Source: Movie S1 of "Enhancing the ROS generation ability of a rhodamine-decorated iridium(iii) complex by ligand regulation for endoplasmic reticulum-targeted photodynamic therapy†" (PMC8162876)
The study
The authors make a rhodamine-decorated iridium(III) complex, Ir-Rho-G2, a light-activated compound (photosensitizer) for photodynamic therapy. They compare it with an earlier complex, Ir-Rho, and with the metal-free rhodamine ligand, and test where the compounds go in cells and what they do after irradiation.

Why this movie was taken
It belongs to the work on where the compound goes inside cells. Living MCF-7 human breast cancer cells are co-incubated with Ir-Rho-G2 and an ER-Tracker dye (endoplasmic reticulum stain). Single panel: fluorescence over a grey image that looks like transmitted light. Green is probably ER-Tracker Green and yellow-orange probably Ir-Rho-G2, which is itself fluorescent (600–700 nm detection in the paper's still images); the movie's colours are not explained. Dose, order of addition, frame interval, total duration and scale are not stated for the movie.

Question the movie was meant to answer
When both dyes are present, how does the signal of each one in the cells behave over time, and where is it?

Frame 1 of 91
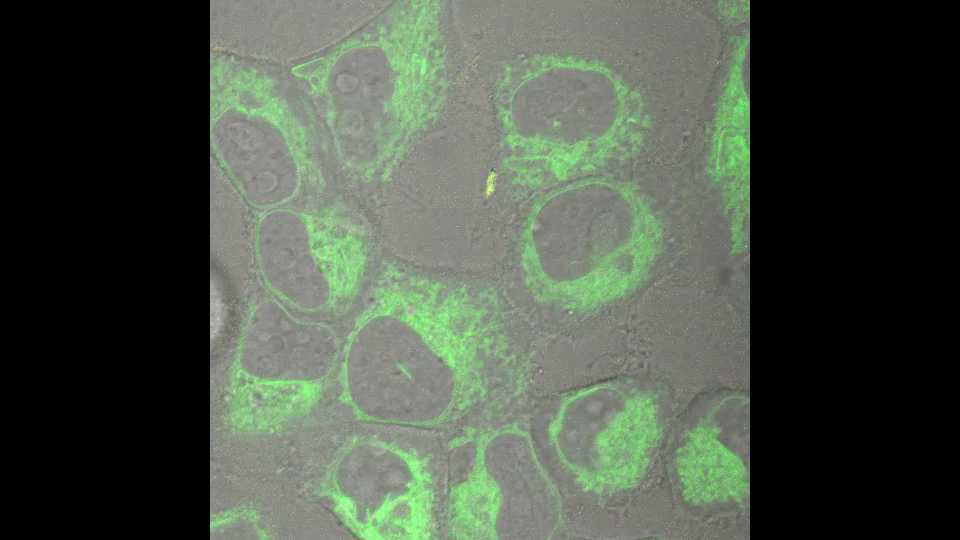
The living MCF-7 breast cancer cells carry a dense, well-formed endoplasmic reticulum, the membrane network that makes secretory and membrane proteins and lipids and stores calcium. The signal assigned to ER-Tracker outlines it as a reticular mass, often piled on one side of the nucleus, and as a thin rim around each nucleus, as expected because the outer nuclear membrane is continuous with the ER. Nuclei exclude the dye and show nucleoli in the transmitted-light image; the short streak inside one nucleus is probably a fold of the nuclear envelope. Brighter straight strands in some cells may be stacked ER sheets seen edge-on.

ER-Tracker Green is typically a fluorescent glibenclamide, which binds sulfonylurea receptors on ER membranes, so its brightness reports dye retention as well as the amount of ER. Ir-Rho-G2 must cross the plasma membrane and then partition into whichever compartment holds it best; the experiment asks where that is, and whether both signals persist together.

At this moment the ER is strongly labelled, but the cells show no Ir-Rho-G2 signal: in its channel they are no brighter than the cell-free space. A refractile speck between the cells emits in both channels, so it is more likely debris than the compound alone. The complex is either not yet present or below detection. The cells look spread, without obvious blebbing.

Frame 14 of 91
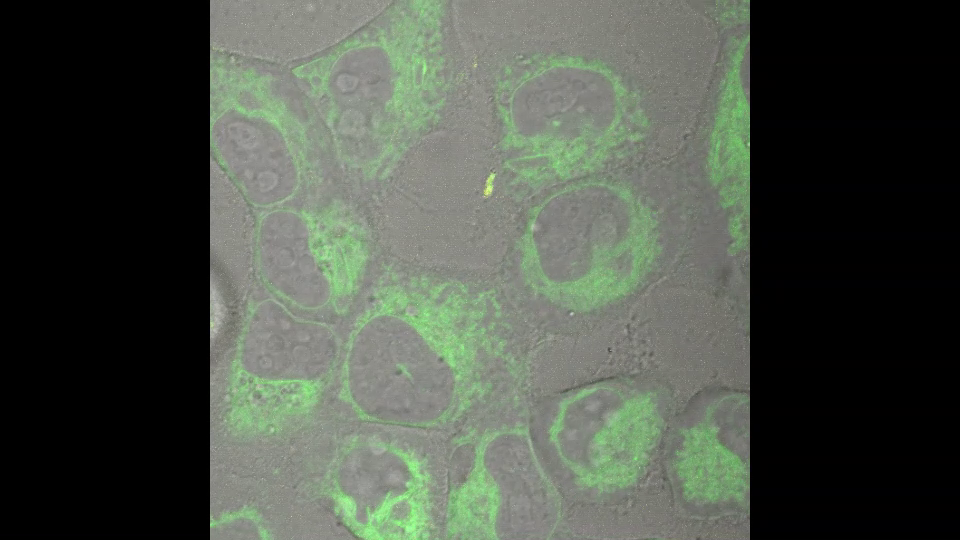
The ER is losing ER-Tracker signal while keeping its architecture. The dye falls by the same small fraction, about 6%, at every new image and is down by roughly a quarter, over dense perinuclear ER and nuclear rims alike, yet the membranes stay reticular and the nuclear envelopes intact. That points to fewer fluorescent dye molecules rather than loss of ER; fragmentation or swelling should have broken up the pattern. The outer tubules of the large central cell shift and rearrange, as a living ER network does, and cell outlines barely change.

Photobleaching by repeated scanning is the simplest explanation, since a constant fraction per exposure is what bleaching gives. Steady release of dye from the membrane could look the same. Ir-Rho-G2 could also displace or quench the dye, but no complex signal has appeared in the cells, so the frames do not favour it as the cause. A slight focus drift may contribute. The speck between the cells keeps its brightness in both channels, which fits debris with its own emission better than ER-Tracker-labelled membrane.

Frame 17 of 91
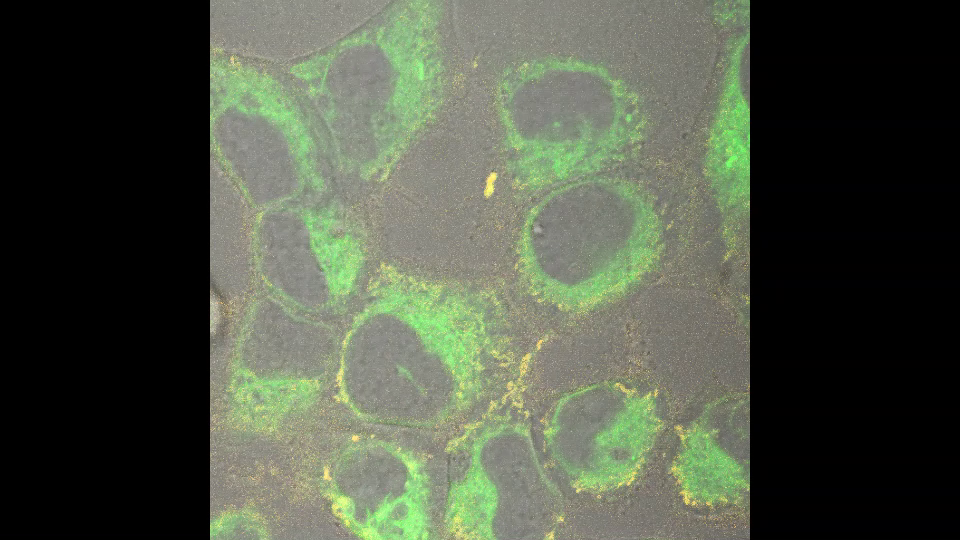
Ir-Rho-G2 has now reached the cells: between one image and the next, its probable signal appears in short, winding threads and grains at the outer fringe of the cytoplasm, while ER-Tracker still fills the perinuclear ER. The signal between the cells more than doubles too, as expected if compound was added to the medium. The nucleolar detail disappears in the same step and the cells shift slightly, so recording probably paused for the addition, with a focus or setting change. That makes the true uptake speed unreadable and could also explain why ER-Tracker brightens again by about a fifth.

The complex presumably enters from the medium and binds the first membranes it meets. Its threads are clearest in the thin cytoplasm where the large central cell meets its neighbours, where ER-Tracker is weak; nuclei and dense inner ER have little, and the two patterns are essentially unrelated within the cells. The thread shapes suggest mitochondria, where cationic rhodamines often collect by following membrane potential, but peripheral ER tubules remain possible. If the compound was indeed absent earlier, the initial ER-Tracker fading was not caused by it, which strengthens photobleaching as the explanation.

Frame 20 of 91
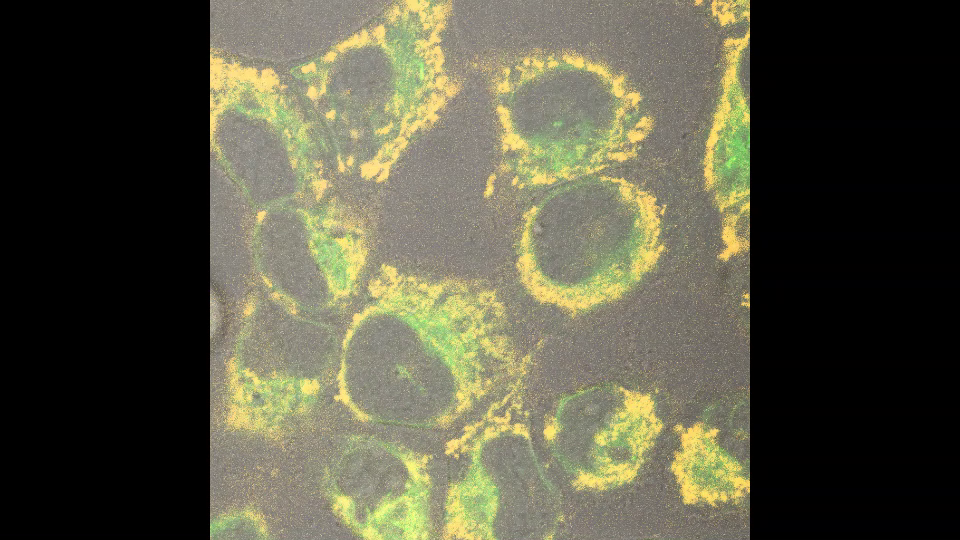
The cells now hold far more Ir-Rho-G2 in their cytoplasm: its signal at least doubles in nearly every cell within one image interval, going from fringe threads to coarse, bright clumps and crescents, while the medium barely brightens. The cells are therefore concentrating the complex well above the medium, presumably by membrane partitioning, perhaps aided by membrane potential. The interval is unknown, so the rate cannot be given.

The complex still favours the outer cytoplasm, while ER-Tracker dominates the inner perinuclear ER and nuclear rims, and the two patterns remain unrelated. Nuclei remain largely excluded. In the central cell the complex forms a mesh of winding threads, which fits mitochondria around the ER. Only the densest parts are saturated, but peripheral ER or endolysosomes cannot be ruled out there.

ER-Tracker loses almost half its signal in this one step, against about 6% per image before the complex arrived. The loss is deepest where the complex is dense, so quenching, energy transfer, displacement or photosensitized destruction of the dye is now more plausible than bleaching at the earlier rate. Rims with little complex still lose about a third, so the cause is not purely local, and a settings change could contribute. The cells keep their outlines, without obvious blebbing.

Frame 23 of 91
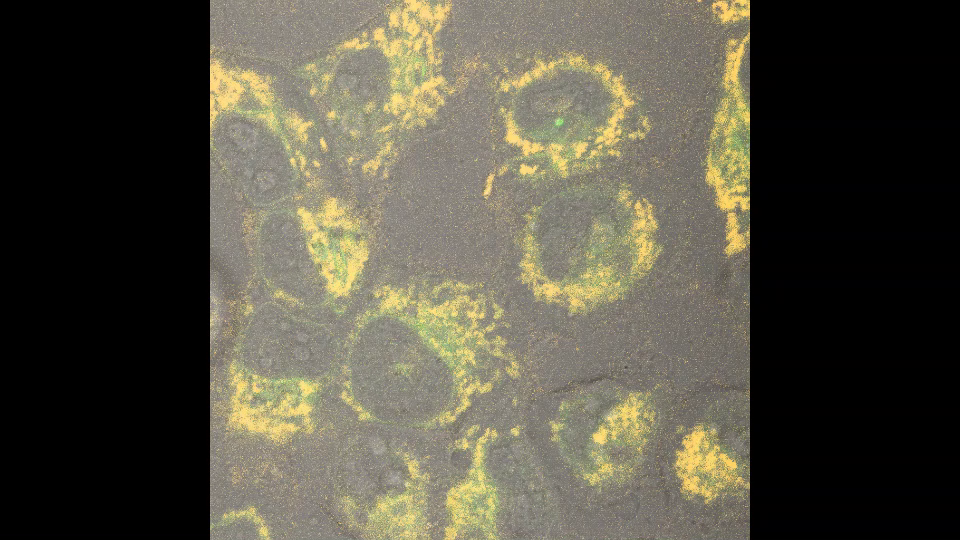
The cells show the first sign of injury: small, clear blebs bulge from the margins of the rounded lower-right cell, where the plasma membrane has probably come off its actin cortex. They are absent in the previous image, although a new focal plane, in which nucleoli reappear, makes their exact onset uncertain.

Ir-Rho-G2 now occupies the inner, perinuclear cytoplasm as well as the outer fringe, so the earlier outer-versus-inner layering looks less like a fixed division between compartments. Uptake is no longer rising everywhere: the signal already falls in the central and several lower cells while the wedge-shaped cell gains. The complex is resolved in several cells as short rods and winding grains, which strengthens the mitochondrial reading. It also fills areas that ER-Tracker marked before, and the two patterns now overlap partly, so ER membranes remain possible. Nuclei still largely exclude it.

ER-Tracker again loses more than half its signal in one step and remains as weak nuclear rims and patches. Places with little complex lose at least as much, so local quenching alone does not explain it; photosensitized dye loss, displacement, bleaching and focus remain candidates. One ER-Tracker spot within a nuclear outline, perhaps an envelope fold, becomes brighter, so the loss is not uniform. The surviving rims argue against gross ER breakdown.

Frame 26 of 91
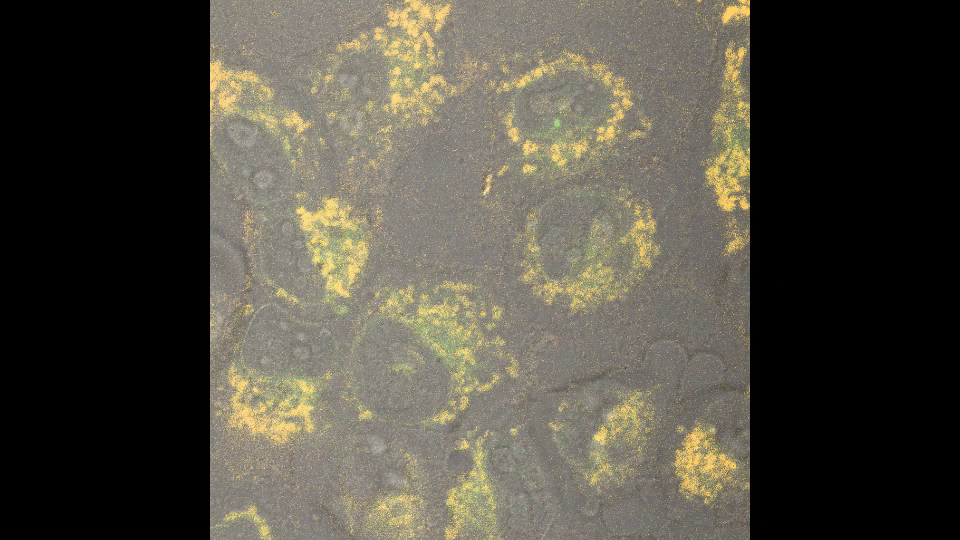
Injury becomes obvious in the lower cells: the small blebs seen one image earlier have grown into smooth, clear blebs about half a nucleus wide, and a neighbouring cell has raised its own beside them. The plasma membrane has probably detached from its actin cortex and filled with fluid. The blebs carry almost no dye, so organelles have not entered them. Their growth at the same margins while nucleoli stay in focus means this is not just a change of focal plane.

Ir-Rho-G2 remains in the cytoplasm but is weaker in most cells, and its rods and continuous bands break into rounder, separate clumps, clearest around the upper oval nucleus. If these are mitochondria, they are probably fragmenting or swelling; refocusing or signal loss could mimic this. Imaging light may be exciting the photosensitizer to make reactive oxygen, but the frames do not separate this from dye or handling stress.

ER-Tracker halves again, including where the complex is sparse and while the complex itself is falling, so quenching by nearby complex cannot explain all its loss. Thin nuclear rims survive.

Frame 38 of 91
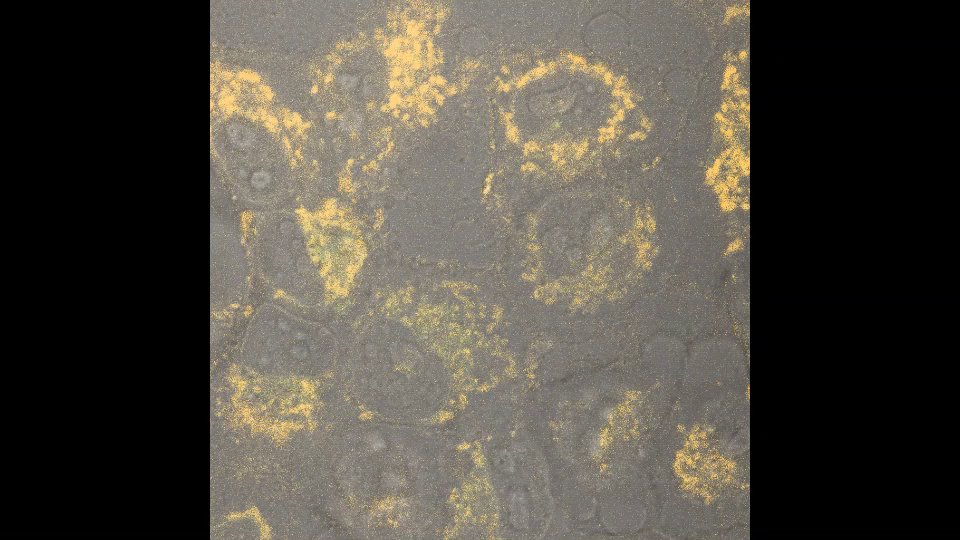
The cells continue to show injury, but individual blebs differ. On the lower cells the paired clear blebs widen at first, then the left one of the pair and the one on the opposite margin of the same cell begin to shrink and lose contrast, while the right one holds its size. Large, smooth, dye-free blebs now also stand beside the upper cells, the biggest about half as wide as the upper oval nucleus is long. The plasma membrane is probably detaching from a weakened cortex as fluid enters. Phototoxicity from Ir-Rho-G2 is plausible, but without an unirradiated or complex-free control, it remains a guess.

ER-Tracker is almost gone, with only traces in a few perinuclear masses and rims; even the bright spot inside the upper oval nucleus fades. Nuclear outlines become sharper in transmitted light meanwhile, so the label is disappearing faster than the structure it marked.

Ir-Rho-G2 behaves differently between cells: after an initial dip it brightens and merges into denser clumps in the upper cells, but weakens in the large central and lower-right cells. Uneven uptake or leakage could do this, though a tilted focal plane could too. Nuclei still exclude it.

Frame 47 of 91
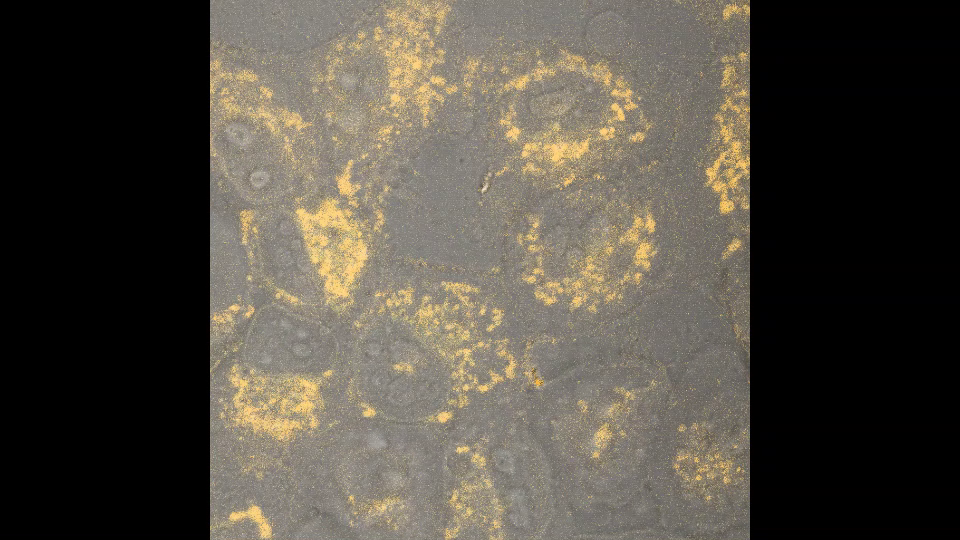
Ir-Rho-G2 is taking over the inner cytoplasm where ER-Tracker lingered longest. In the wedge-shaped cell, the complex gradually fills the perinuclear mass as the last ER-Tracker fades. It also strengthens in the large central cell and its left neighbour, so the earlier weakening there was probably not lasting leakage. The complex may be moving between membranes, or injured organelles may be gathering near the nucleus. A tilt or focus change could contribute, because the upper-left cells dim and turn hazy meanwhile.

In the central cell, the complex now sits in separate, rounded grains, which fits fragmented mitochondria but also endolysosomes. It also marks a short patch within the nuclear outline, perhaps an envelope fold, so ER-type membrane remains a candidate; elsewhere the nuclei largely exclude it.

The rounded lower-right cell draws some of its blebs back. The left one of the pair shrinks and disappears, and the one on the opposite margin collapses into a crumpled contour, while the cell's nucleoli stay visible. In other cells, blebs retract when an actin cortex re-forms inside them and pulls the membrane in [PMC4632591], so this cell may still have a working cortex; deflation without a cortex is also possible. The neighbouring cell keeps its broad bleb, so this is not general recovery.

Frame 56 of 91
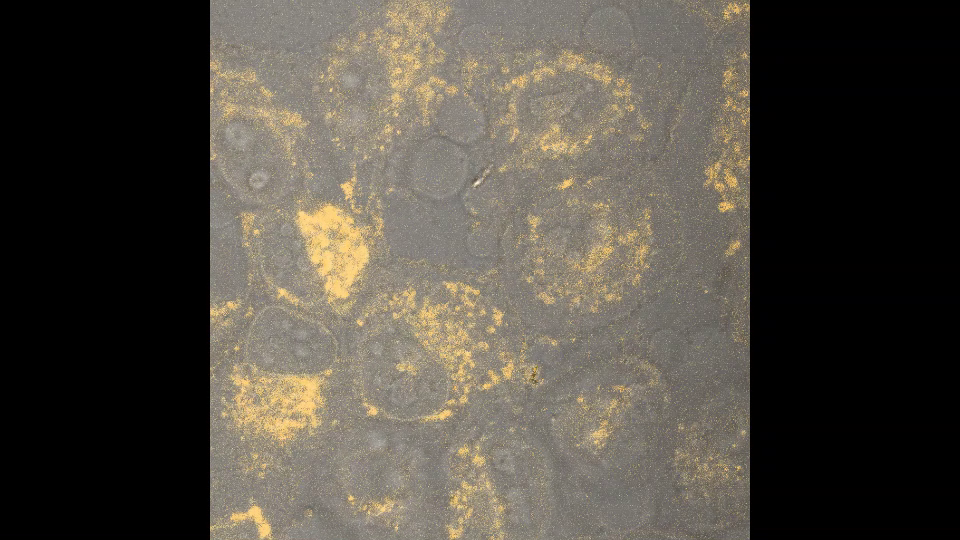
Injury is spreading among the cells: large, smooth, dye-free blebs now balloon into the space between the upper and central cells. They come into view abruptly, and the largest widens by the current frame, so focus alone does not explain it. New clear blebs also form on the lower-right cell near the margins where earlier ones had been withdrawn, so its cortex is not stably restored. Pressure is probably driving cytosolic fluid through weakened membrane-cortex attachments. The absence of complex inside suggests its labelled organelles stay behind, as in the earlier blebs.

Ir-Rho-G2 diverges further between cells. Its clumps fade step by step around the upper oval nucleus, in the cell below and along the far-right edge, while it fills the wedge-shaped cell's perinuclear mass more evenly. Uniform bleaching cannot produce both; leakage, loss of membrane potential or swelling that shifts cells through the focal plane could. A faint haze over the lower-left, central and wedge-cell nuclei also begins to rise above the cell-free background; it may be out-of-focus cytoplasm.

In the central cell, the complex also extends as a thin crescent along the nuclear edge. That strengthens perinuclear ER as one site, though flattened mitochondria could lie there. ER-Tracker is no longer detectable, so direct overlap can no longer be tested.

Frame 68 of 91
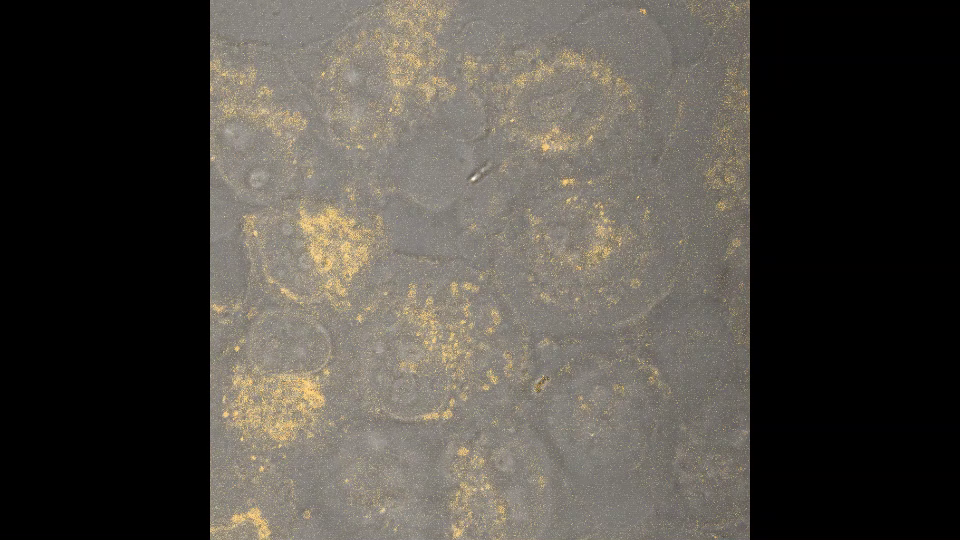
Ir-Rho-G2 signal is now falling in almost every cell, including the wedge-shaped cell that was filling earlier, so the divergence between cells narrows. The decline is steady: above background, the wedge cell loses about two fifths of its perinuclear signal, and the lower-right cell loses most of its bright streak. Photobleaching, perhaps aided by reactive oxygen the complex generates, could do this. It is not the whole account, because the faint signal over the lower-left, central and wedge-cell nuclei first edges up and then hardly falls while the nearby cytoplasm dims. A little complex may be leaving its stores for the cytosol or nucleus, although blur from swollen cells could look similar. Leakage to the medium remains possible. In the central cell the nuclear patch fades, while peripheral grains and part of the nuclear-edge crescent persist, so loss is uneven.

Injury advances meanwhile. Two neighbouring blebs beside the upper oval nucleus meet and merge into one several times larger, and the one between the upper and central cells widens before its outline blurs. A smooth, clear rim also appears around the cell below the upper oval nucleus. The blebs stay free of complex, suggesting continued fluid entry beneath a detached but still-sealed membrane. Nuclear outlines and nucleoli remain visible in many cells, but the nucleus above the lower-left mass starts to shrink and round up.

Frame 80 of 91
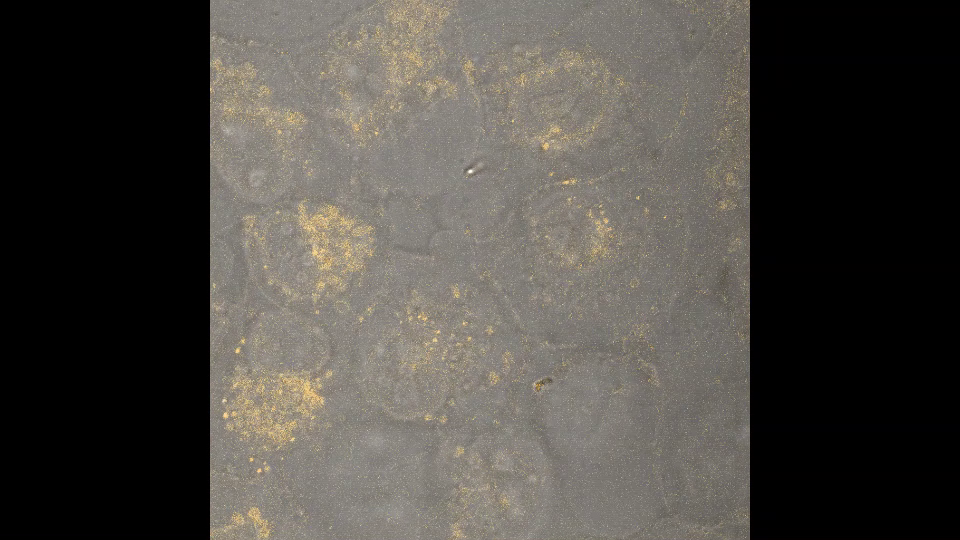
The cells are retaining less and less Ir-Rho-G2, and very unevenly. The central cell loses its nuclear-edge crescent and most of its larger clumps step by step, more than half its signal above background, leaving scattered compact puncta. The wedge-shaped cell and the lower-left cell lose only about a third and a quarter, and keep dense masses. These cells receive the same scanning light, so bleaching alone is unlikely. Leakage, loss of mitochondrial potential or swelling out of focus probably contributes, although dense stores would also hide bleaching better. The surviving puncta could be rounded mitochondria, endolysosomes or aggregates; their shape no longer identifies the organelle.

Blebbing is still advancing. A broad, smooth dome of nearly dye-free cytoplasm expands over the lower-right cell, whose last grains vanish, and the lower cell to its left also blurs into a smooth haze. The merged bleb beside the upper oval nucleus spreads until it is wider than that nucleus. Fluid entry beneath a detached membrane remains the likely cause.

Nuclei are now affected, but unevenly: the one above the lower-left mass keeps shrinking into a smaller, rounder outline, while the upper oval nucleus keeps its size. Shrinkage may be early condensation, as in necrotic cells after photodynamic treatment with another photosensitizer [PMC4284736], or water loss; focus drift could exaggerate it. Nucleoli persist, and the nuclei gain no further complex.

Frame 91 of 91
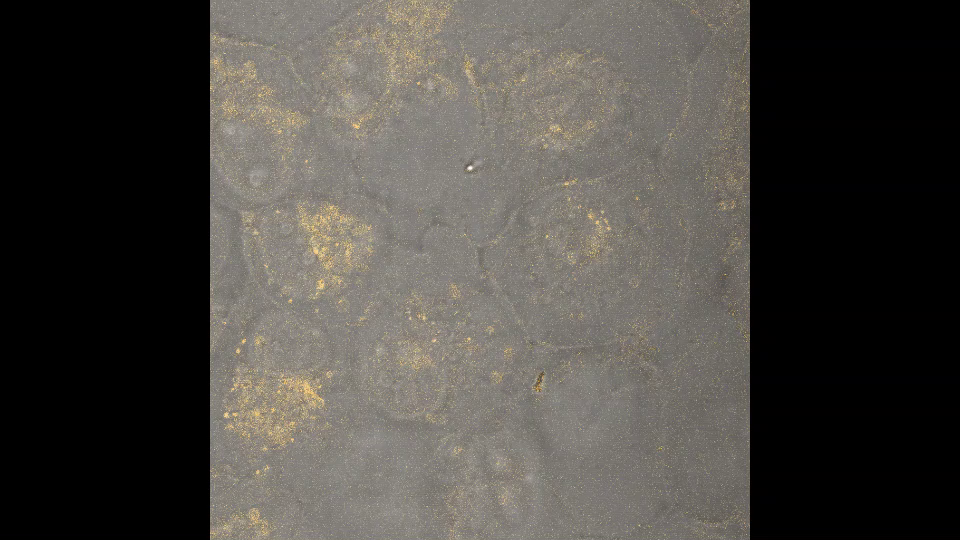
The cells end the movie with Ir-Rho-G2 still in their cytoplasm but ever more thinly held. The cell around the upper oval nucleus loses more of its remaining grains, and the wedge-shaped cell's perinuclear mass thins gradually while compact spots stand out at its lower edge. The lower-left cell keeps the densest store. Continued bleaching plus uneven leakage or organelle damage fits best.

In the central cell, puncta dwindle while a hazy patch persists over the nuclear outline, and a small patch appears over the round nucleus above the lower-left mass. Both nuclei stay slightly brighter than the cell-free space. These could be envelope folds or overlying membrane brought into focus; limited nuclear entry is possible but unproven.

The nucleus above the lower-left mass ends clearly smaller and rounder than in mid-movie, and the central one shrinks a little too, whereas the upper oval nucleus changes little, so cells differ in how far the injury has gone. The bleb outlines between the upper and central cells blur, while the margin of the cell to their right sharpens, so refocusing prevents a reading of rupture or recovery. Nucleoli remain visible in several cells. With ER-Tracker essentially gone, ER and mitochondrial sites for the complex remain unresolved, and the cells' fate is unknown.

